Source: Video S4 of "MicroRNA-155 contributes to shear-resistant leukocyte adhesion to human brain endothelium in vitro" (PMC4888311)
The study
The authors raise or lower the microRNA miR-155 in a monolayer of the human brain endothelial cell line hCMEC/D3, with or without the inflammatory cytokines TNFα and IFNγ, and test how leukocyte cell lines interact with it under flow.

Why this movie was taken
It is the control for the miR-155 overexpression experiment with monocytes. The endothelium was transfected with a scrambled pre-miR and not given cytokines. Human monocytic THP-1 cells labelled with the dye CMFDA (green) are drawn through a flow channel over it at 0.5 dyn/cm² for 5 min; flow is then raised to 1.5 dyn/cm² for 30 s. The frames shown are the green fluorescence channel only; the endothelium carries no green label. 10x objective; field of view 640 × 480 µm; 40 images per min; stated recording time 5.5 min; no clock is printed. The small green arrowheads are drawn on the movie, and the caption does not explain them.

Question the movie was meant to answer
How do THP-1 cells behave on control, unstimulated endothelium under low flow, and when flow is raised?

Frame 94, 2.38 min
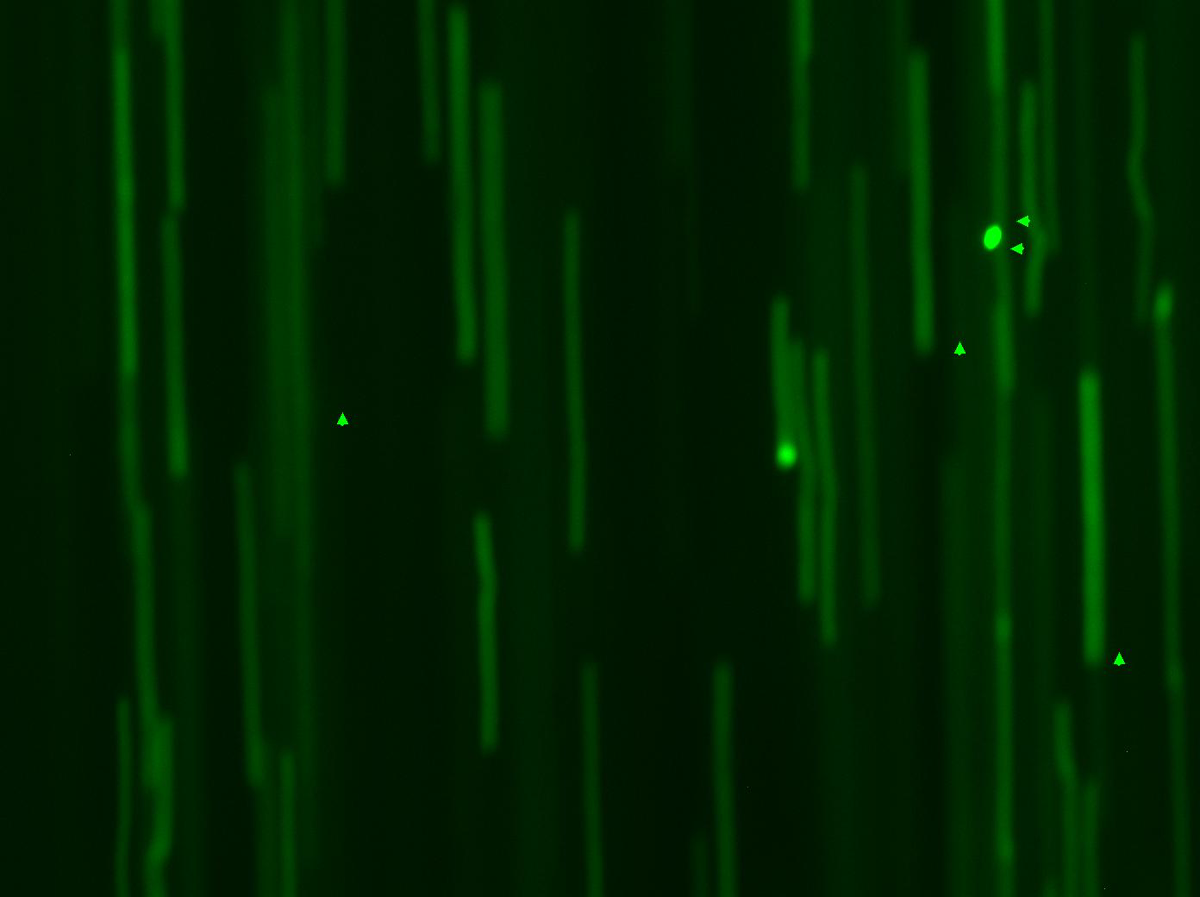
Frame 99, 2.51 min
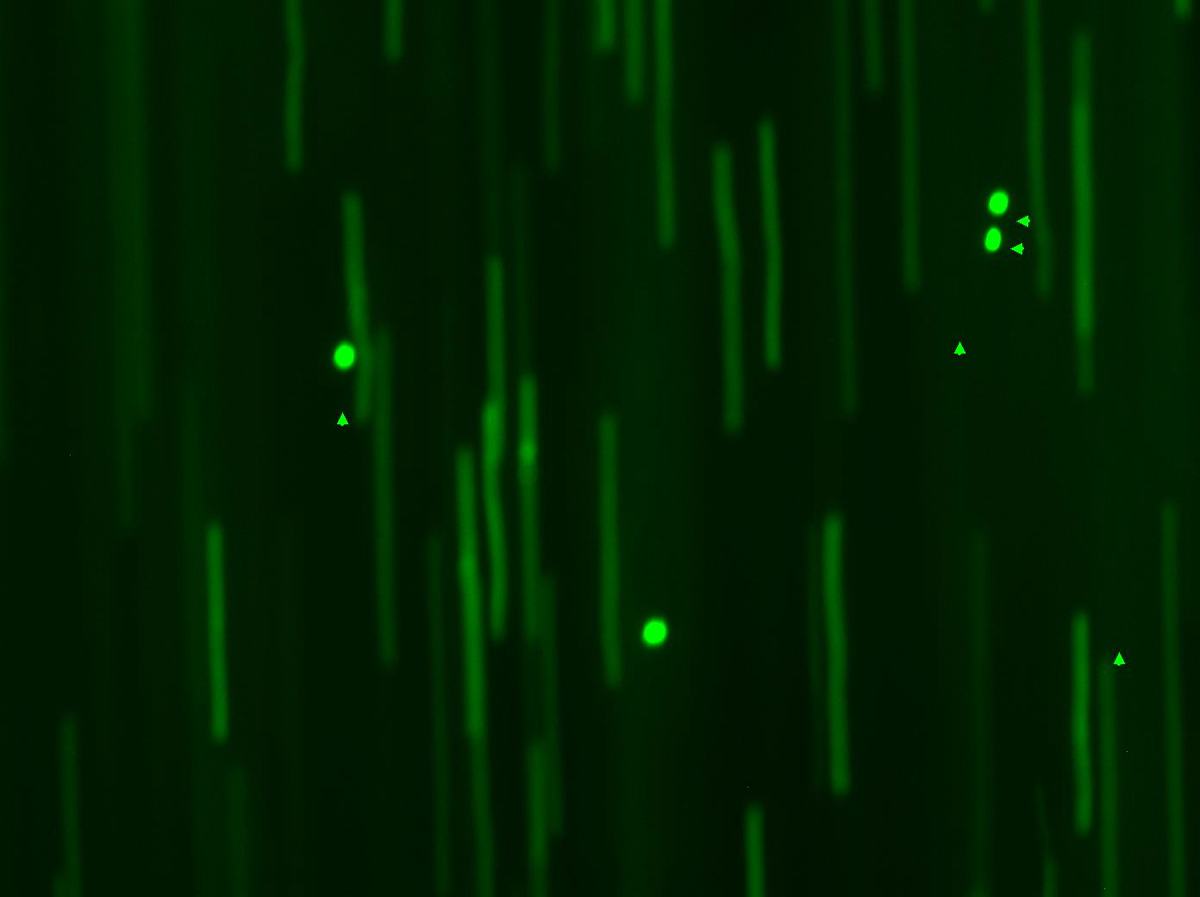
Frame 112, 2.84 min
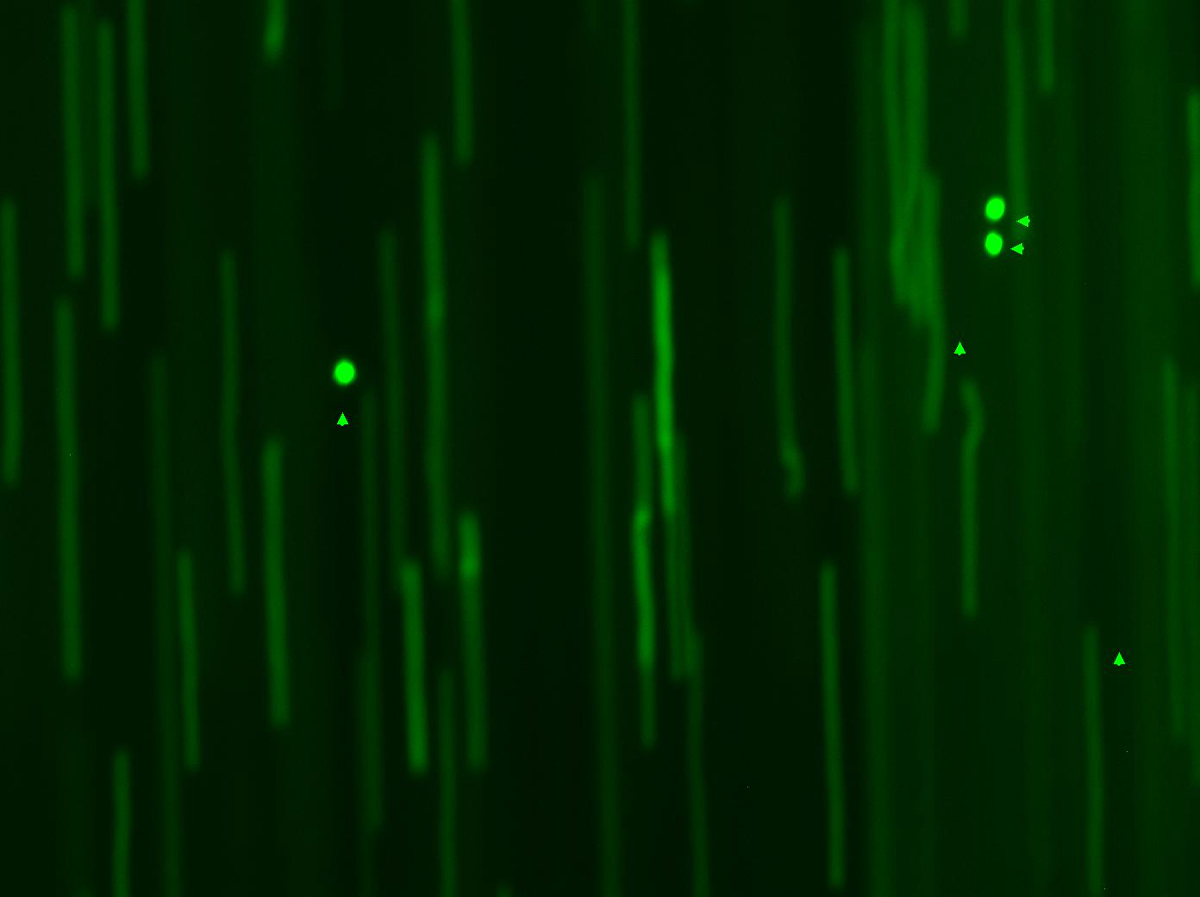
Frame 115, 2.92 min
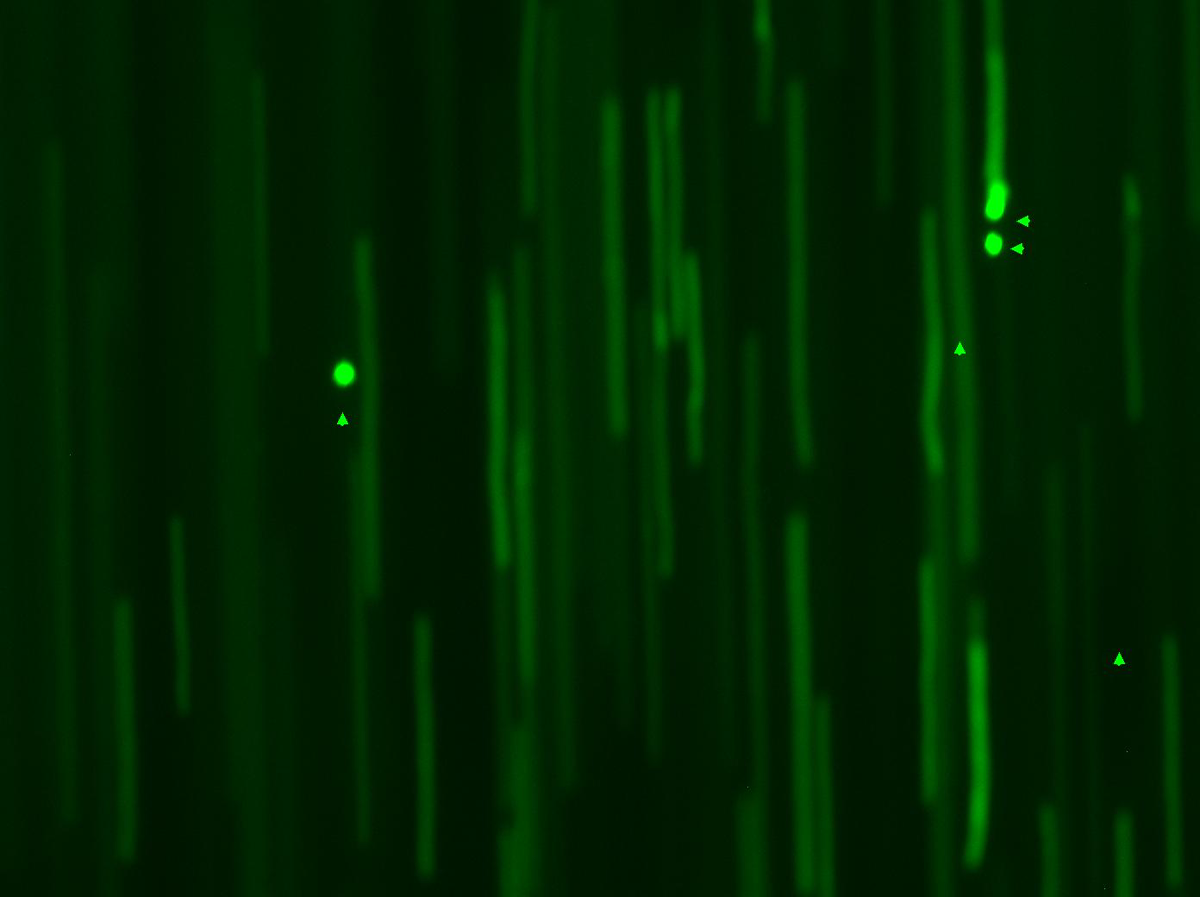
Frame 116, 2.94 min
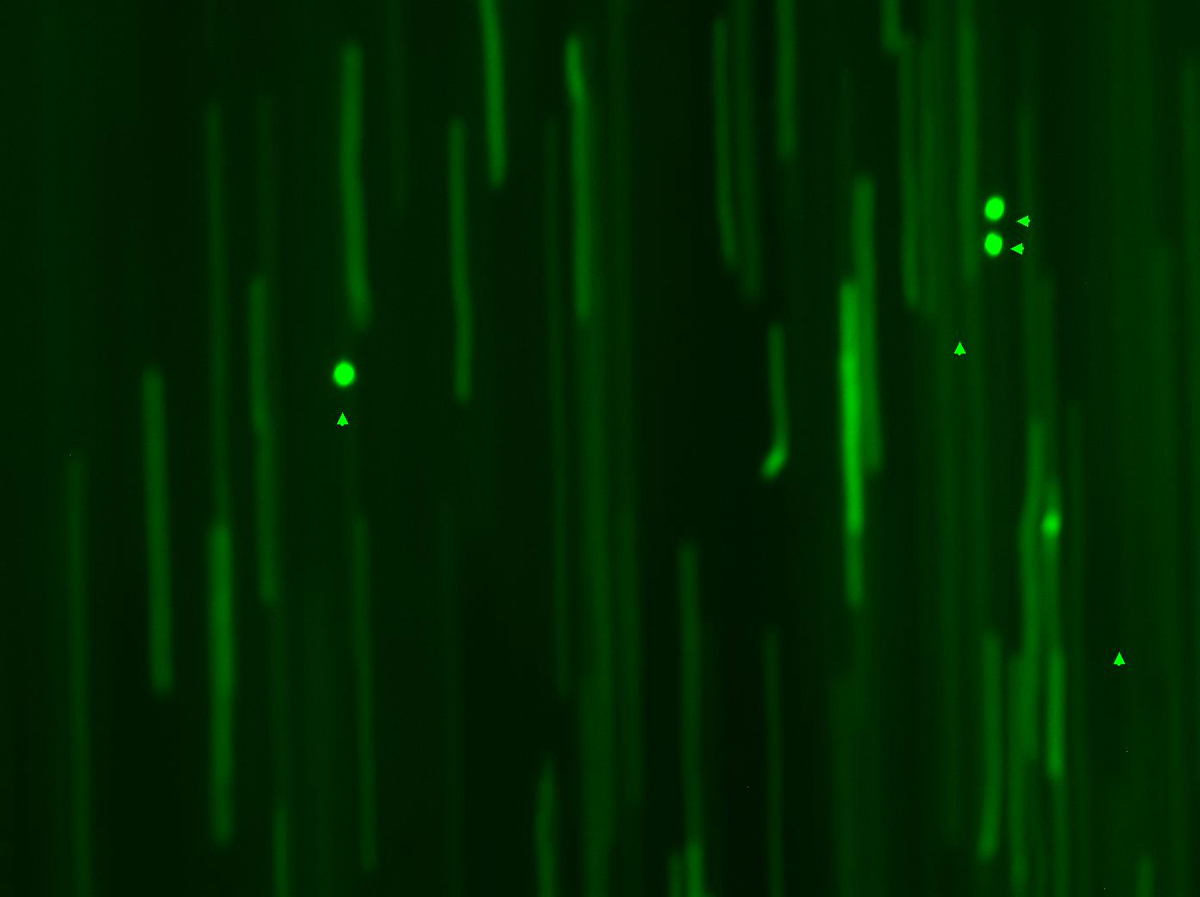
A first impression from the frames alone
A second, unmarked spot repeatedly brakes monocytes without keeping any. Seen: a track ends in a compact bright cell here at 2.38 min. A cell veers, slows and brightens at almost the same place at 2.94 min, and another shortened track brightens at its end there at 5.17 min. On the contact sheets these three sites lie within about 10 µm. Tracks also bend near here at 2.02, 2.84 and 3.91 min. At 2.97 min a bright track starts close to where the 2.94 min cell stopped, so it may be that cell being released about one image later. The notes treated these as unrelated weak contacts. Inference: this may be a fixed patch that supports short-lived tethers, or a ridge that slows cells, but lacks what is needed for arrest. It would then differ from the lanes beside the arrowheads, where cells hold. If so, tethering and arrest are spatially separate properties of resting endothelium. Chance is possible, because passing cells are many and the site was picked by eye.

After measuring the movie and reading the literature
Monocytes bump around an invisible obstacle
In one movie, monocytes flowing over resting brain endothelium repeatedly slow at one unmarked spot, where most of the slowed tracks bend around a small dark gap with a thinned-out strip behind it, so the spot is more likely an unlabelled lump they bump into than a patch that briefly holds them, though nobody imaged the lump.

The first reader noticed that monocytes slow repeatedly at one unmarked place and suggested a patch that tethers cells without arresting them. The place is real. The explanation is disfavoured, but the tests that would settle it, brightfield of this field or inert beads, do not exist.

Each frame is a time exposure: a moving cell draws a streak and a slow cell a bright end. The three named events lie within about 8 µm. A detector found 62 slow points in frames 70-208, 7 of them within 11 µm of this spot; lane shuffling predicts 0.37, and the largest cluster anywhere in 2000 shuffles was 5. Chance is excluded, even though the site was picked by eye.

Averaging the frames shows a bright arch over a dark hole, with a dark strip behind. By eye, 6 of the 7 slowed tracks bend there, 4 left and 2 right; one simply stops. A fixed band through the hole carries 18 tracks upstream and 5 downstream, the strongest depletion in the unmasked field. The hole carries no dye. A flat adhesive patch would not predict hole, bends and thinned lane together; a lump would.

A similar site occurs in 1 of 4 other single-channel movies, with Jurkat cells (MOESM3): 9 slow events, 7 bending or sliding, 2 continuing nearly straight. In the one movie with brightfield, 10 of 12 lasting phase-bright bodies are dark in the dye channel, one of them a round body about 20 µm across. That such a body sits at this spot is inference.

Several results pull the other way. Arrested labelled cells, which should act as obstacles, left no equally clear wake, though that control is poor. One flanking column gains tracks (4 to 18), but the wider flank does not (18 to 17), so I cannot show that every blocked cell was moved aside. A second slow site in MOESM3 has no wake at all, so not all slow sites need be obstacles.

Two details of the first account fail or lack support. The bright track in frame 117 is about 2.5 times brighter than the frame-116 cell, so it is not its release. And slowing upstream of a bump needs no bond; weak adhesion to the lump remains possible and untested.

The paper counts only firm adhesion. The nearest paper opened, PMC3281875, studies flowing cells colliding with an adherent cell. What remains is one practical instance: bumps in adhesion assays may mimic brief tethering.

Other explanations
1. Flat adhesive patch that tethers without arresting (first reader), about 8%. For: 7 short slowings, no capture; frame 94 stops without bending. Against: it does not predict a hole, two-sided bends (6 of 7) or a thinned lane (18 to 5).
2. Obstacle plus weak adhesion to it, about 25%, an add-on and not exclusive of the best explanation. For: compact pauses in frames 82, 94, 153. Against: slowing on an upstream face needs no bonds. Untested.
3. Ordinary topography of a tall intact endothelial cell: a form of obstacle, included in the 80%, not separable here.
4. Chance cluster, <1%.
5. Imaging artefact (dust, flat field, drawn mark), about 3%: background is normal before and between cells; single tracks bend.
6. Flow pulsation or shake, about 1%: would affect all tracks in a frame, not one coordinate. Not separately measured.
7. Lanes simply wandering in the laminar flow, about 7%: lanes do drift sideways across the field, but this does not explain the slowing.

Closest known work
PMC3281875 (opened) is the nearest: in a flow chamber, tumour cells approach, collide with and form transient aggregates with an adherent neutrophil; local flow is disturbed and capture is reported mostly downstream. Same: a flowing cell meets a cell-sized body at very low Reynolds number. Different: adhesive, identified partner; no map of tracks. Left as new: only this instance, an unlabelled site in a leukocyte adhesion assay shown by slow points plus a thinned lane.
PMC9960998 (opened; passage gave only critical-diameter results) and PMC8951003, PMC4985627 (openings only): lateral displacement of particles by engineered posts. Same principle by inference; different setting.
PMC4888311 (source) does not report it in the passages read. Other searches gave no title or opening describing it; older flow-chamber papers outside this index may.

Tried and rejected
Frame 117 as release of the frame-116 cell: rejected on brightness. Coarsely smoothed mean image: spot unremarkable (ratio 1.036, top 6%); the arch needed finer normalisation. Field-wide void scans on track counts were swamped by arrested cells and arrowheads and give no p value. Wakes behind arrested cells: no clear wake. Flank band 790-806: no rise, 18 to 17. A second dark gap at (958,418) looks similar in the averages but lies near an arrowhead and arrested cell and had no slow-point cluster among the top sites; not counted. MOESM3 site (1080,469), 7 events, shows a bright spot and no wake: repeated slowing can occur without an obstacle signature, which leaves room for adhesive sites elsewhere. Not run: blinded classification of every passage, dwell times, MOESM6 cluster shape.

